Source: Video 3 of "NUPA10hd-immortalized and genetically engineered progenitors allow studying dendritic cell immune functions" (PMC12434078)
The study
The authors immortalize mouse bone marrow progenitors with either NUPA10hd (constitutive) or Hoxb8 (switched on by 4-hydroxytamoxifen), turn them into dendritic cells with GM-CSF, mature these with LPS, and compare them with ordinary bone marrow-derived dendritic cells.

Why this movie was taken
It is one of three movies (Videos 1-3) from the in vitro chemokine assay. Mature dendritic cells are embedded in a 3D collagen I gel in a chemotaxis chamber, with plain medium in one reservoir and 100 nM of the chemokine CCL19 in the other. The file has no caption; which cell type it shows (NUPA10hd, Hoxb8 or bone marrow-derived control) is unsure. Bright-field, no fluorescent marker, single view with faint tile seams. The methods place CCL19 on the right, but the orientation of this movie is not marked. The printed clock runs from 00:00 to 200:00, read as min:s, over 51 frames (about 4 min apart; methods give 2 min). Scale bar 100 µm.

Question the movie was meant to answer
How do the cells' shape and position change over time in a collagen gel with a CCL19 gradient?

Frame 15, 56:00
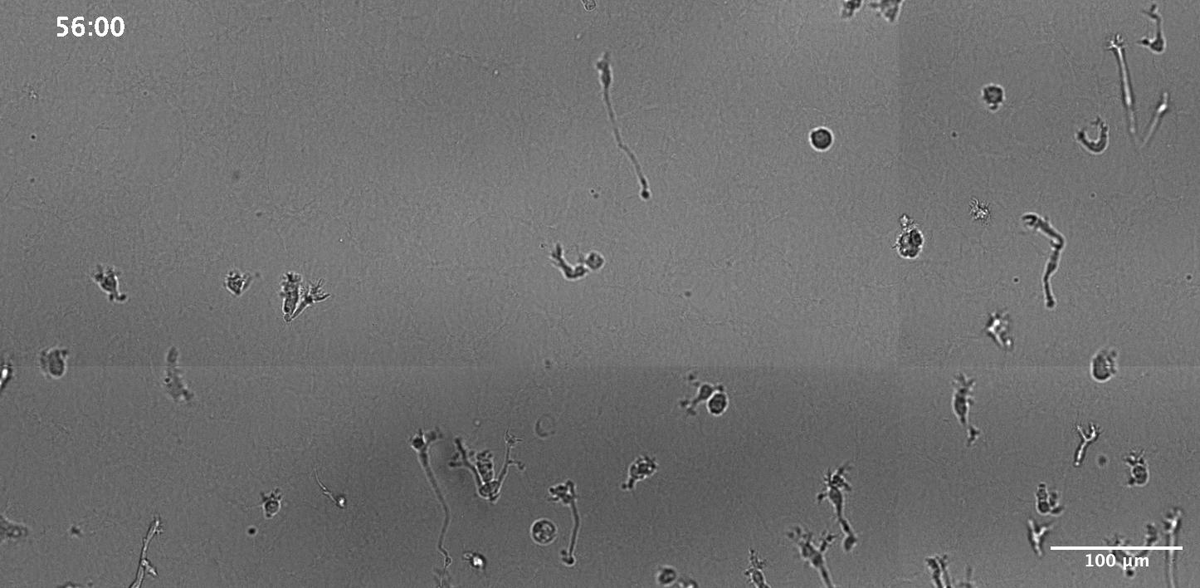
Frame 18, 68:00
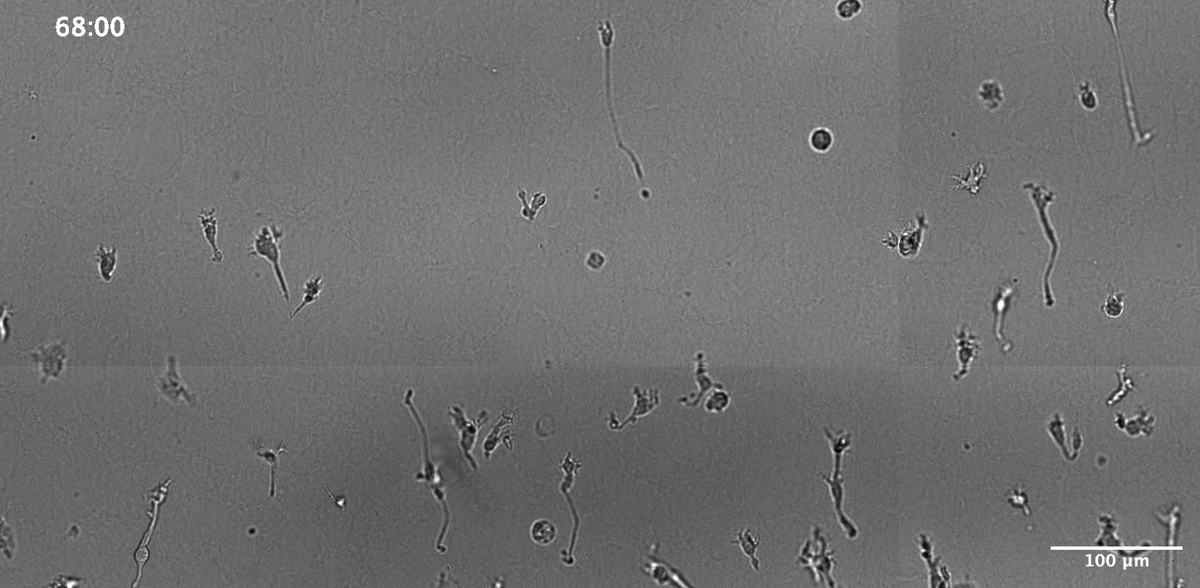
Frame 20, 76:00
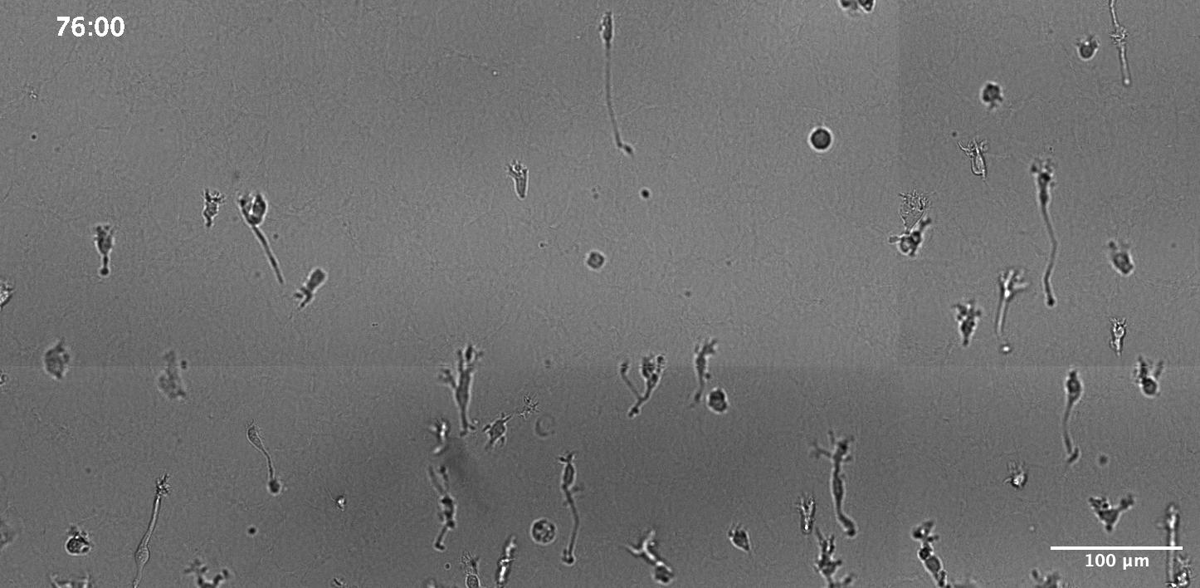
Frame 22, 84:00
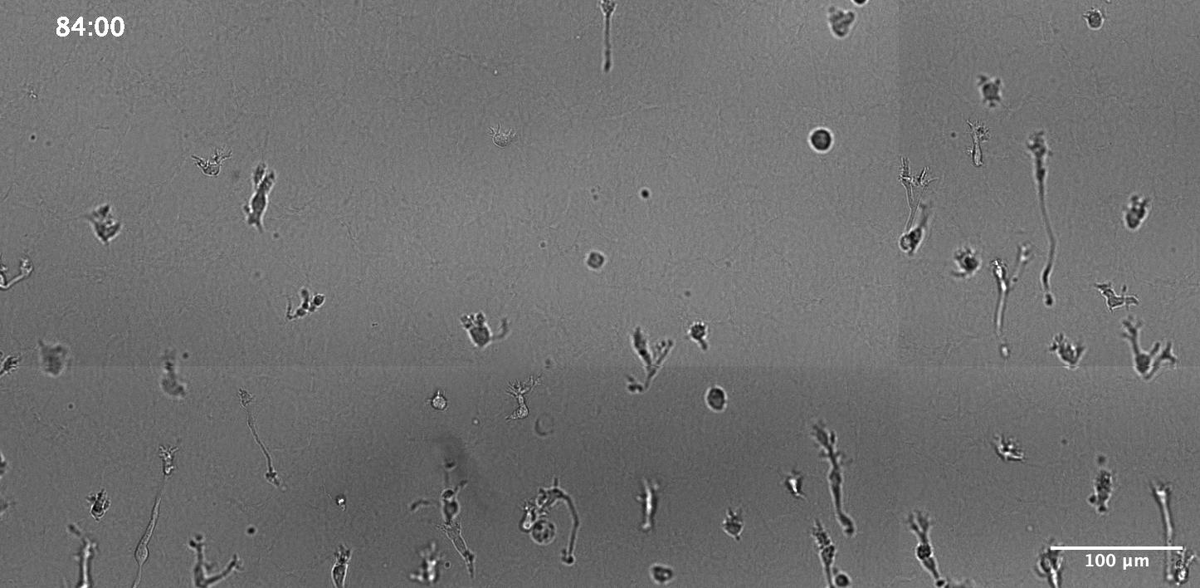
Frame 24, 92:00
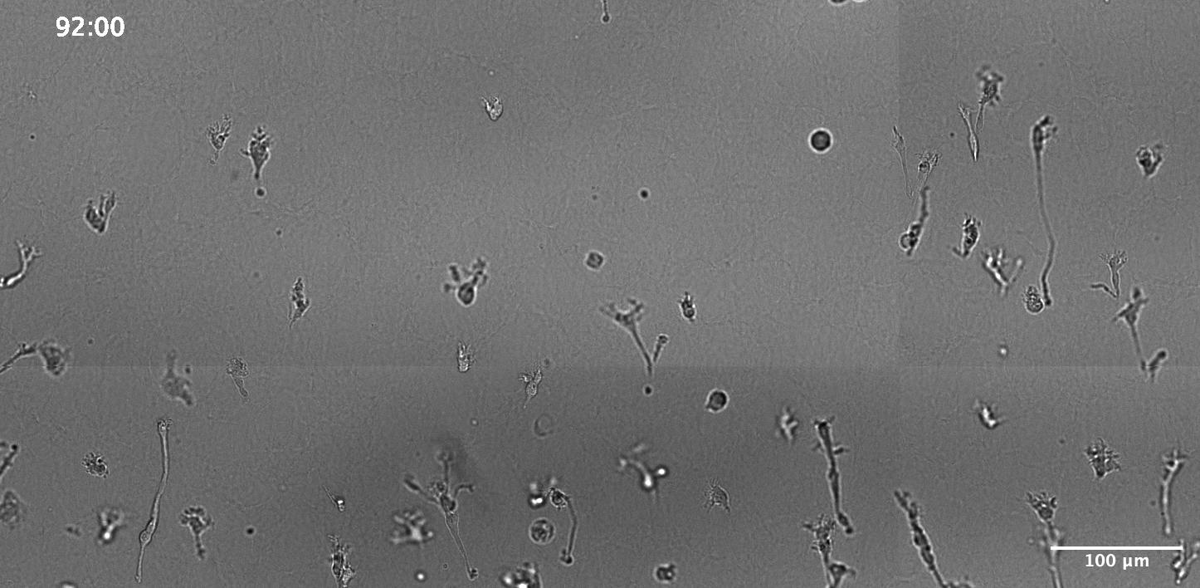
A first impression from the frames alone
The anchored tail keeps a sideways kink in the same place for over two hours while the cell pulls on it. Seen: from about 40:00 the rear knob is fixed, and a bend a few tens of µm above it stays at nearly the same place to 200:00, although the tail thins and lengthens past 220 µm. A second bend nearer the front (56:00-60:00) later straightens. Known: a taut strand straightens unless something holds it sideways. Inference: the tail is probably routed around a fixed collagen fibre. Friction around such bends would add up, as with a rope round a post, and could shield the rear anchor from the pull at the front. That would explain why this rear never releases while neighbours recoil within 4 min. The earlier notes consider weak contractility or trapping but do not use the persistent kink as evidence.

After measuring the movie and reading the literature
Stretched dendritic-cell tail keeps bends fixed in gel
A dendritic cell stuck by its rear in a collagen gel kept the same sharp bend in its stretched tail for over two hours, probably because the gel holds the tail sideways, but a few other tails show that bends neither stop a rear from coming free nor are needed to keep it stuck.

Two tests the larger claim needs, labelled collagen and laser cutting, cannot be run here, and a comparison of bent with straight tails went against it. What remains is a real observation with a modest explanation.

A mature dendritic cell is held by its rear and stretches to well over 200 µm. Its tail keeps a sideways bend. After removing drift, the apex, about 42 µm ahead of the held knob, creeps only about 1.1 µm between frames 18 and 51 (132 min), while its angle eases from about 35° to 25°. The bend is local. A smaller opposite bend also lasts, and a third appears when the front swings right.

One detail needs correcting. The lasting kink is where the front turned left in frames 14-17, the bend the reader thought had straightened. It opened, moved about 5 µm inward and stopped, as if slack had been drawn up against something.

What holds it? A faint strand in averaged frames meets the tail just below the apex and is weakly visible before the cell came. The statistics are thin, and adhesion of the tail itself is not excluded. A second traced tail had a kink that stayed within about 2 px for over 70 min; when its rear tore free, the loose end followed the bent path round the corner. So in 2 of 2 traced tails the bend is fixed in the gel; three more show this by eye.

The idea that friction at bends explains why this rear never lets go is not supported. Of five bent held tails, four came free or parted. One straight tail in Video 1 kept its knob for at least 200 min. In this small, hand-picked set, bends were neither enough nor needed.

A weaker idea stays open: bends as places where tails part. Two of two right-angle tails in Video 2 parted at or near the bend, leaving the distal piece behind. In one, the distal knob did not move. But a gap also opened beyond that bend, and in the other the remnant began about 10 px past the corner, so the corner was not a clean barrier.

Figure 2, the text passages and the supplement report only migration statistics and general shape change. Entanglement and fragmentation of dendritic cells in complex spaces are known (PMC7265309). New here is only the description of fixed bends in held tails.

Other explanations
1. Capstan shielding as the main reason this rear stays (about 8%). For: Video 2 hooked cell, front parted above the bend at frames 24-25 and the distal knob did not move in frames 21-25. By eye in the long cell, the rear recoil of frames 7-9 ended close to where the tail had been bent in frames 7-8. Against: 4 of 5 bent tails came free or parted; 1 straight tail held at least 200 min; in the hooked cell a gap also opened on the far side of the bend at frame 25, and the dot left there later drifted several px; in the second Video 2 cell the remnant after frame 25 began about 10 px beyond the bend, so the corner itself did not hold; below the main kink of the long cell darkness fell about 27% (mid) and 16% (rear) from frame 27 to 51, with no clear trend above. Speed of freed ends (about 8-17 µm per 4 min for the top cell against 29-52 for the long cell, by eye) does not isolate the bend: the top cell was slow before the corner and fastest in the interval when it passed it, and the long cell's tail was also bent.
2. Adhesion of the tail at the apex (about 25%, not exclusive with steric holding). The inward slip and passage round a corner argue against firm adhesion, but in different cells or at an earlier time.
3. A slack or stiff tail that keeps its shape (about 10%). Against: the corner is local and matrix-fixed. Tension was not measured.
4. Drift, seam or projection artefact (under 3%): drift measured and removed; seam at y about 365. Bends in z are invisible.

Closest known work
Nearest opened: PMC7265309 (Kopf 2020, passages): dendritic cells in collagen and pillar or channel devices elongate, entangle and fragment when microtubule or Lfc control of retraction fails. Same: caught protrusions or rears in complex geometry, loss of coherence. Differs: no fixed tail bend followed over time in the passages read; ruptures in the path-choice assay were seen only in drug-treated cells.
PMC12456409 (opened, passages; galectin-9): weak RhoA-driven rear contraction slows the cell rear in collagen. Differs: molecular cause, no bend geometry.
Not opened, abstracts only: PMC9581844 (elastic rod on a capstan), PMC9376816 (nucleus bending round slender obstacles), PMC10497540 (protrusions coiling around fibres).
What is left as new: only the description of matrix-fixed bends in held tails, 2 measured cells and 3 by eye.

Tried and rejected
Drift from blob centroids failed and was replaced by background matching. Strand direction as a force argument: the strand meets the tail from the concave side and cannot be followed past it. Darkness as a tension gauge: inconclusive, since dark material shifts between rear and mid segment in frames 18-24. The upper-bend fit failed in frames 40-42 and 46-49; its persistence there rests on images. The Video 2 knob finder is unreliable at several frames (17, 26, 27, 30-32) and only frames 21-25 are used. The speed comparison of freed ends was withdrawn as evidence for drag at bends. No release-time census: tails were hand-picked and many are cut off by the movie ends. Literature search covered openly licensed papers only; Lämmermann 2008 was not opened.

